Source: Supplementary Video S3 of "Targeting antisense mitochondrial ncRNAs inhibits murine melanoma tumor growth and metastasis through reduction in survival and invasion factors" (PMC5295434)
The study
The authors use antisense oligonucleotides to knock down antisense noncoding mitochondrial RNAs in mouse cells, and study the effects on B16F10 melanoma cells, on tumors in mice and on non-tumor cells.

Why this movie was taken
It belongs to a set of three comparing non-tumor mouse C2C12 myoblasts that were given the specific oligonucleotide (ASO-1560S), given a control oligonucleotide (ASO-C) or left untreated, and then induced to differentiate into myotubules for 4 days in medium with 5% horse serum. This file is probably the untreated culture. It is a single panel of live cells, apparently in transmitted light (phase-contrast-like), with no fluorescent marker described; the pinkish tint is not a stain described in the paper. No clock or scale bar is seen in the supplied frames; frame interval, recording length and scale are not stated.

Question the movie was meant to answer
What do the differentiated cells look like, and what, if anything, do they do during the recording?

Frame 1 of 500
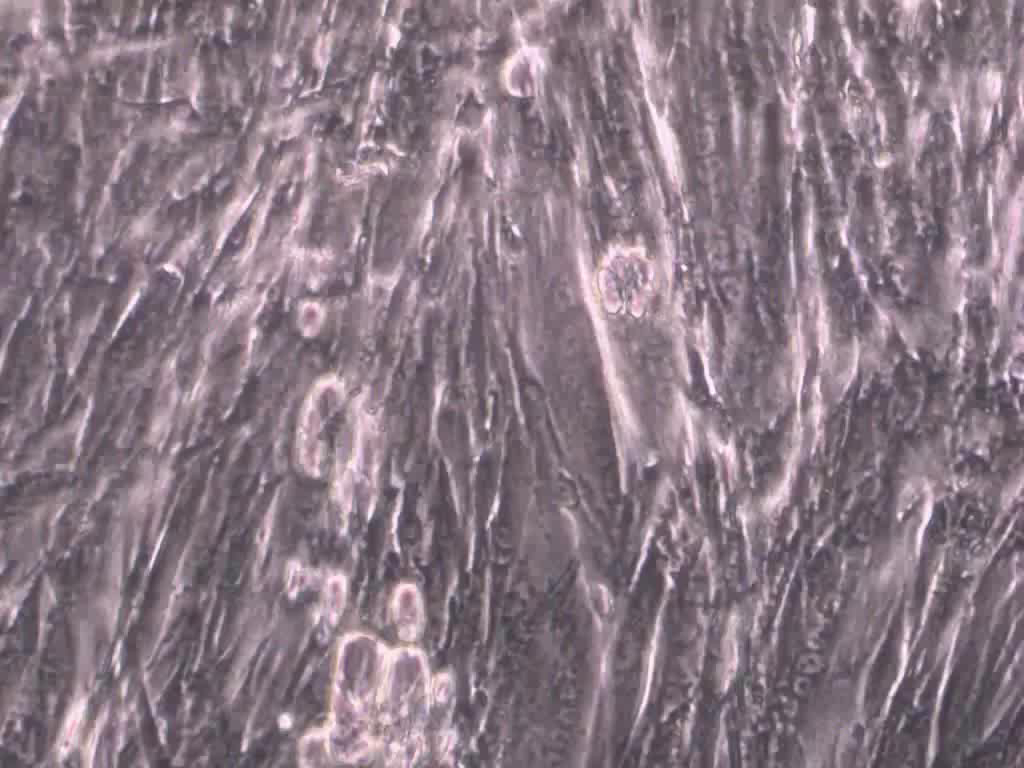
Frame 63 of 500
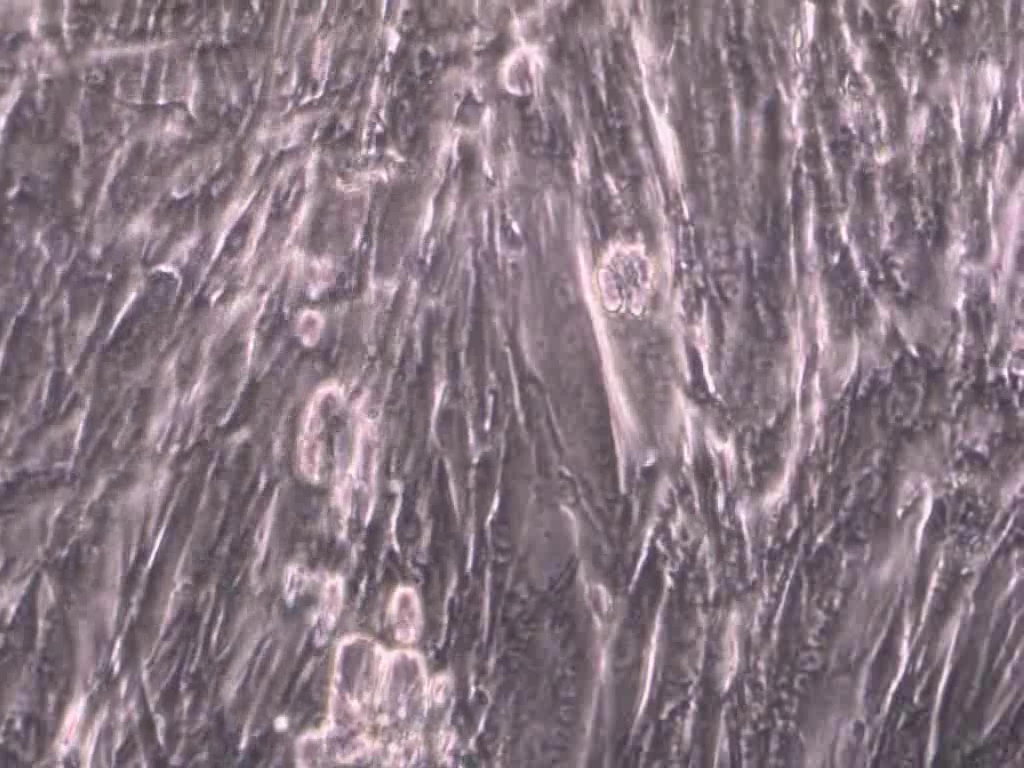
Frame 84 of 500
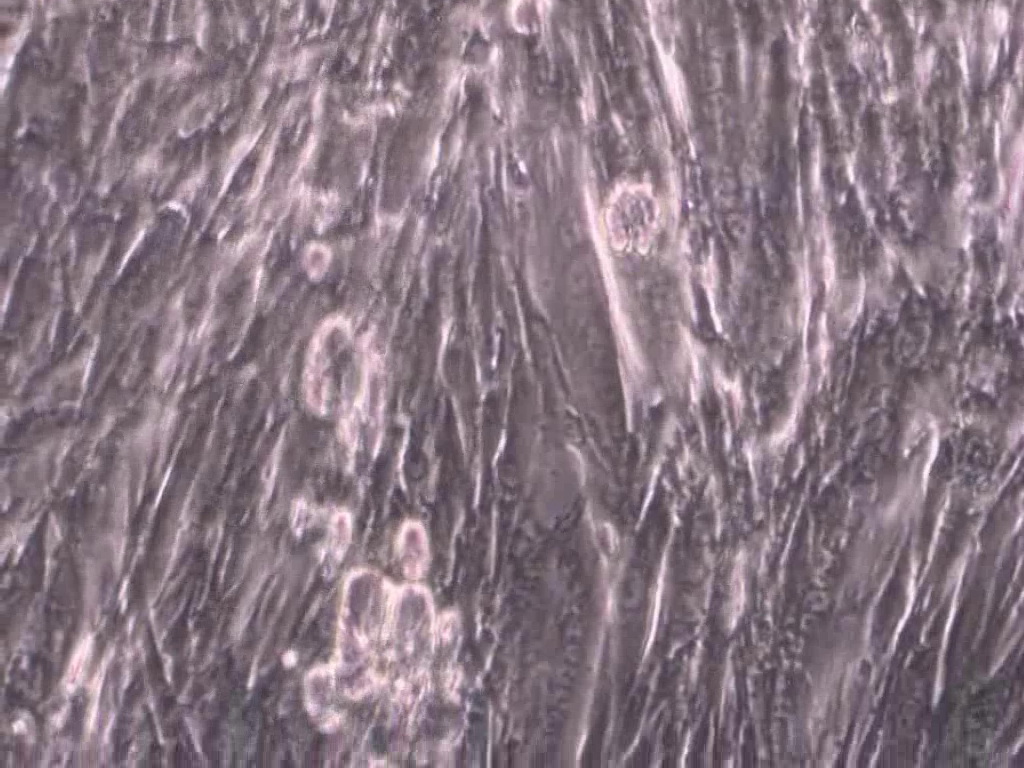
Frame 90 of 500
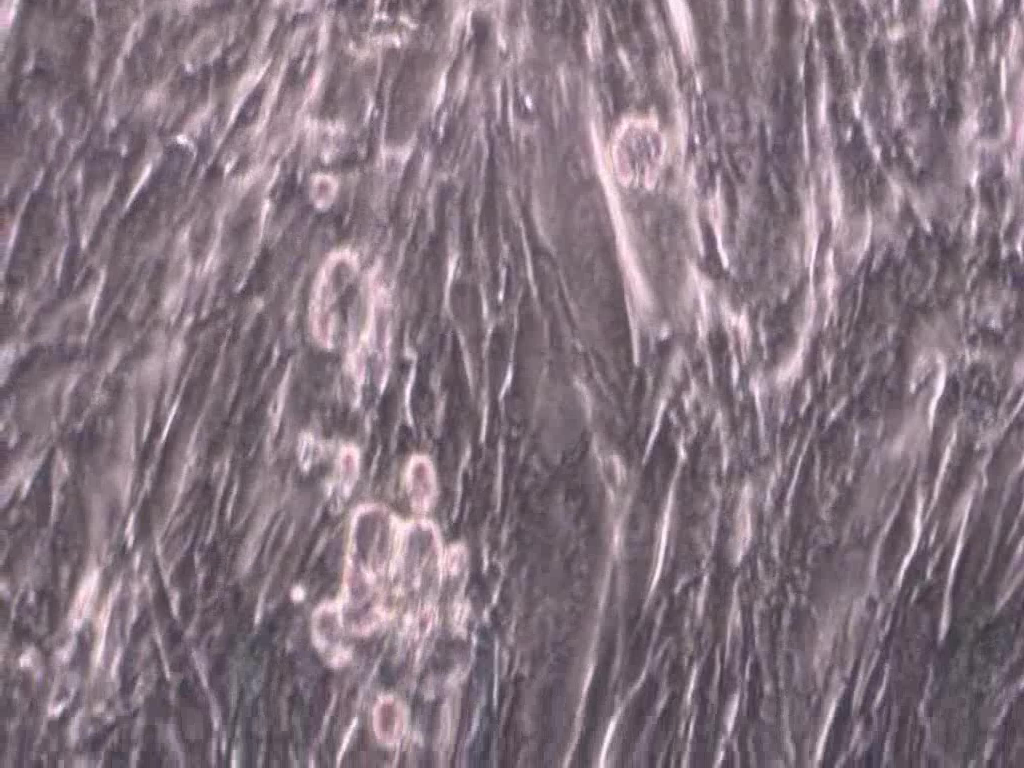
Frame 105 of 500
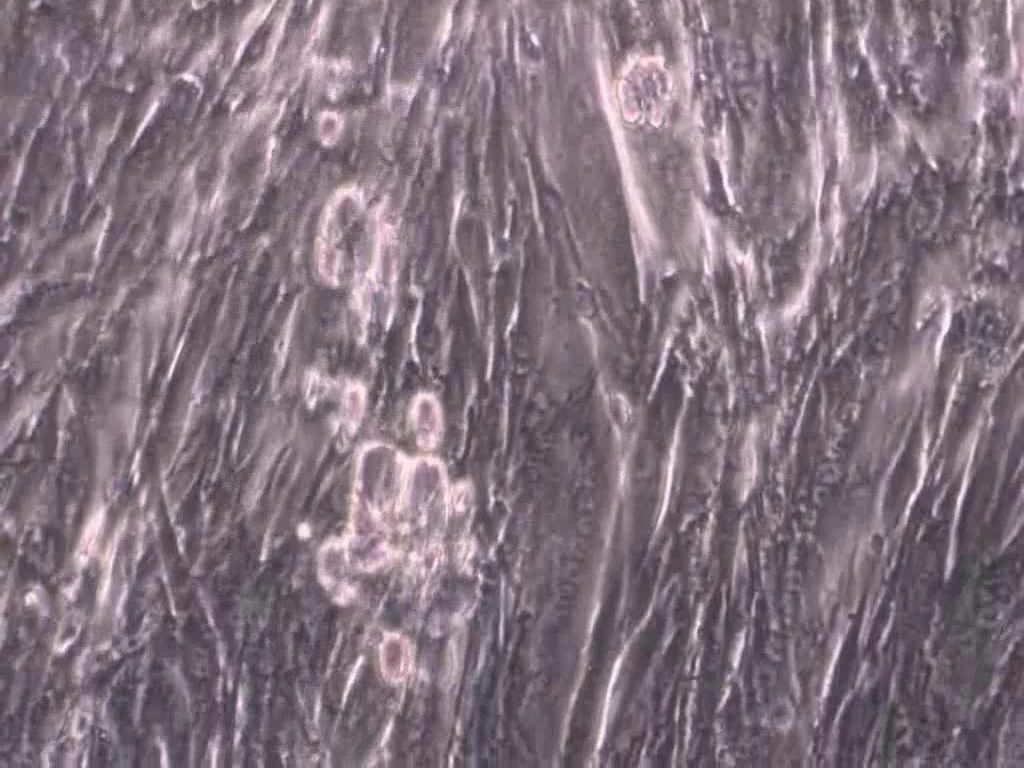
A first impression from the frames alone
The beat keeps phase like a clock for more than forty cycles. The peaks logged in the notes from frame 63 to 494 fit one fixed period of about 9.8 frames. Each falls within about two frames of its predicted time, with no sign of growing error, although the view moves through several domains. A free-running pacemaker with large cycle-to-cycle variability would drift in phase. The misfit suggests jitter of no more than about 5% per beat, which a very regular intrinsic pacemaker could still achieve. Spontaneous C2C12 twitching is usually weak or irregular, so an undocumented electrical stimulus is a serious alternative. My earlier summary gives a similar interval for the other two cultures, which coupling cannot explain across separate dishes. If pacing was used, the movie shows competence to respond and not a spontaneous rhythm.

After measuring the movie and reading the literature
Untreated muscle cell sheet beats without phase drift
In one of three filmed dishes of mouse muscle cells, the sheet twitched 51 times in a row with no missed beat and no detectable build-up of timing error; the two sister dishes also never missed a beat but ran at different rates and drifted, and whether any dish was electrically paced is unknown.

What cannot be tested comes first: no stimulator record, true time stamps or unpaced sister dish is available, so the cause of this rhythm is undecided.

The timing itself is real. After removing stage motion and measuring local tissue displacement, I recovered 51 consecutive contractions in the main movie, none missed or extra, while the view passed through differently oriented domains. Nine detector settings gave the same 51 beats. The period is 9.778 +/- 0.004 frames and the worst beat about 0.9 frame off. Variance between beats does not grow with their number, and fitted accumulating jitter is zero. A power test limits how much that means: jitter of 2% per beat would be caught 83% of the time, 1% only 38%. So the claim is below about 2%, in 1 of 3 movies. About one frame in five is a repeat, and observed scatter is twice what my ideal sampling model gives.

Within a field, active blocks move within about a third of a frame of each other and no second rhythm appears, but a quarter of active blocks at frames 1-70 follow the mean only loosely. I did not separate contracting tissue from tissue dragged along.

The sister movies change the meaning. Both beat without a skip (2 of 2), but at 9.04 and about 10.0 frames, and both slow by about 3%; one starts with long intervals. With the trend removed, one is also free of accumulating jitter and the other is not. The intervals are similar, not equal, so the first reader's argument for a shared stimulator is weakened, though variable camera timing remains possible.

Two explanations remain. One is a coupled sheet with a regular pacemaker, about 55%: spontaneous culture-wide synchrony is known in mouse primary myotubes (PMC6190753), coupling is inferred in rat myotubes (PMC5095645), and no stimulation is mentioned in the paper or supplement passages read. The other is undocumented pacing, about 40%: C2C12 hardly contract robustly on their own (PMC4650824), and 1 Hz pulses make nearly all twitch together (PMC3534077). Rates and drift favour the first; regularity and the usual behaviour of this line favour the second.

The paper reports only retained contraction; Supplementary Figure S3 and Figure 2F add stills and viability. If unpaced, this is a precise case of a known behaviour. If paced, it is ordinary.

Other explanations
1) Undocumented electrical pacing, about 40%. FOR: no failures or extra beats, no accumulating jitter in main, none in other1 once a smooth trend (which a drifting camera rate could add) is removed, near-simultaneous response, day-4 C2C12; 1 Hz pulses are common and make nearly all myotubes twitch together. AGAINST: different periods, smooth slowing in two dishes, residual wander and slow early intervals in other2, no stimulator documented. It survives if camera timing varied or the setting was changed; other2 has many held frames near its start (29 repeats in the first 100), but beat width did not track interval (r=0.19). 2) Vibration, pump or flicker, under 2%: affine motion removed and displacement patchy. 3) Repeated frames making a false rhythm, under 1%: cadence 5 frames, beats at 9.04-10.0, real displacements. 4) A few strong zones dragging passive neighbours: about 25% as a contributor to synchrony within a field, not exclusive of the others; I did not separate active from dragged tissue, so 'every cell beats' is not shown.

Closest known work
Nearest: PMC6190753 (opened): mouse primary myotubes on an electrode array spontaneously synchronise across the chip in all 9 cultures, 15.8 Hz in the example at 31 days, propagation about 1.1 m/s. Same: unstimulated, culture-wide, one-to-one. Differs: primary cells, older, electrical, faster, clock precision not given in passages read. PMC5095645 (opened): rat myotubes, concomitant spontaneous bursts from day 3-4, coupling inferred; bursts, not a steady beat. PMC3534077 (opened): C2C12, few beat spontaneously, almost all follow 1 Hz pulses; the pacing rival. PMC4650824 (opened): C2C12 hardly contract robustly without training. PMC7411013 (opened): strong spontaneous C2C12 contractions after about 10 days on gelatin, regularity not analysed. PMC6555731 (opened): spontaneous C2C12 movie, no timing. PMC13394671 (opened): C2C12 pacing review. LEFT AS NEW: only the measured regularity in one standard C2C12 dish, and only if it was unpaced.

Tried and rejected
Raw frame differencing: usable only when the stage is still. First sliding-median script returned nothing and was rewritten. Search for an independent rhythm in any block: none found. Beat width in other2 as an internal clock: inconclusive (r=0.19). First jitter fit for other2 hit the edge of its grid (0.60); on a wider grid it is 0.76 (0.64-0.94) including the irregular start. The earlier wording 'at most 0.9% jitter' was withdrawn after the power test. No frame rate recoverable: frames only. Literature searches for C2C12 beat-interval statistics found none.

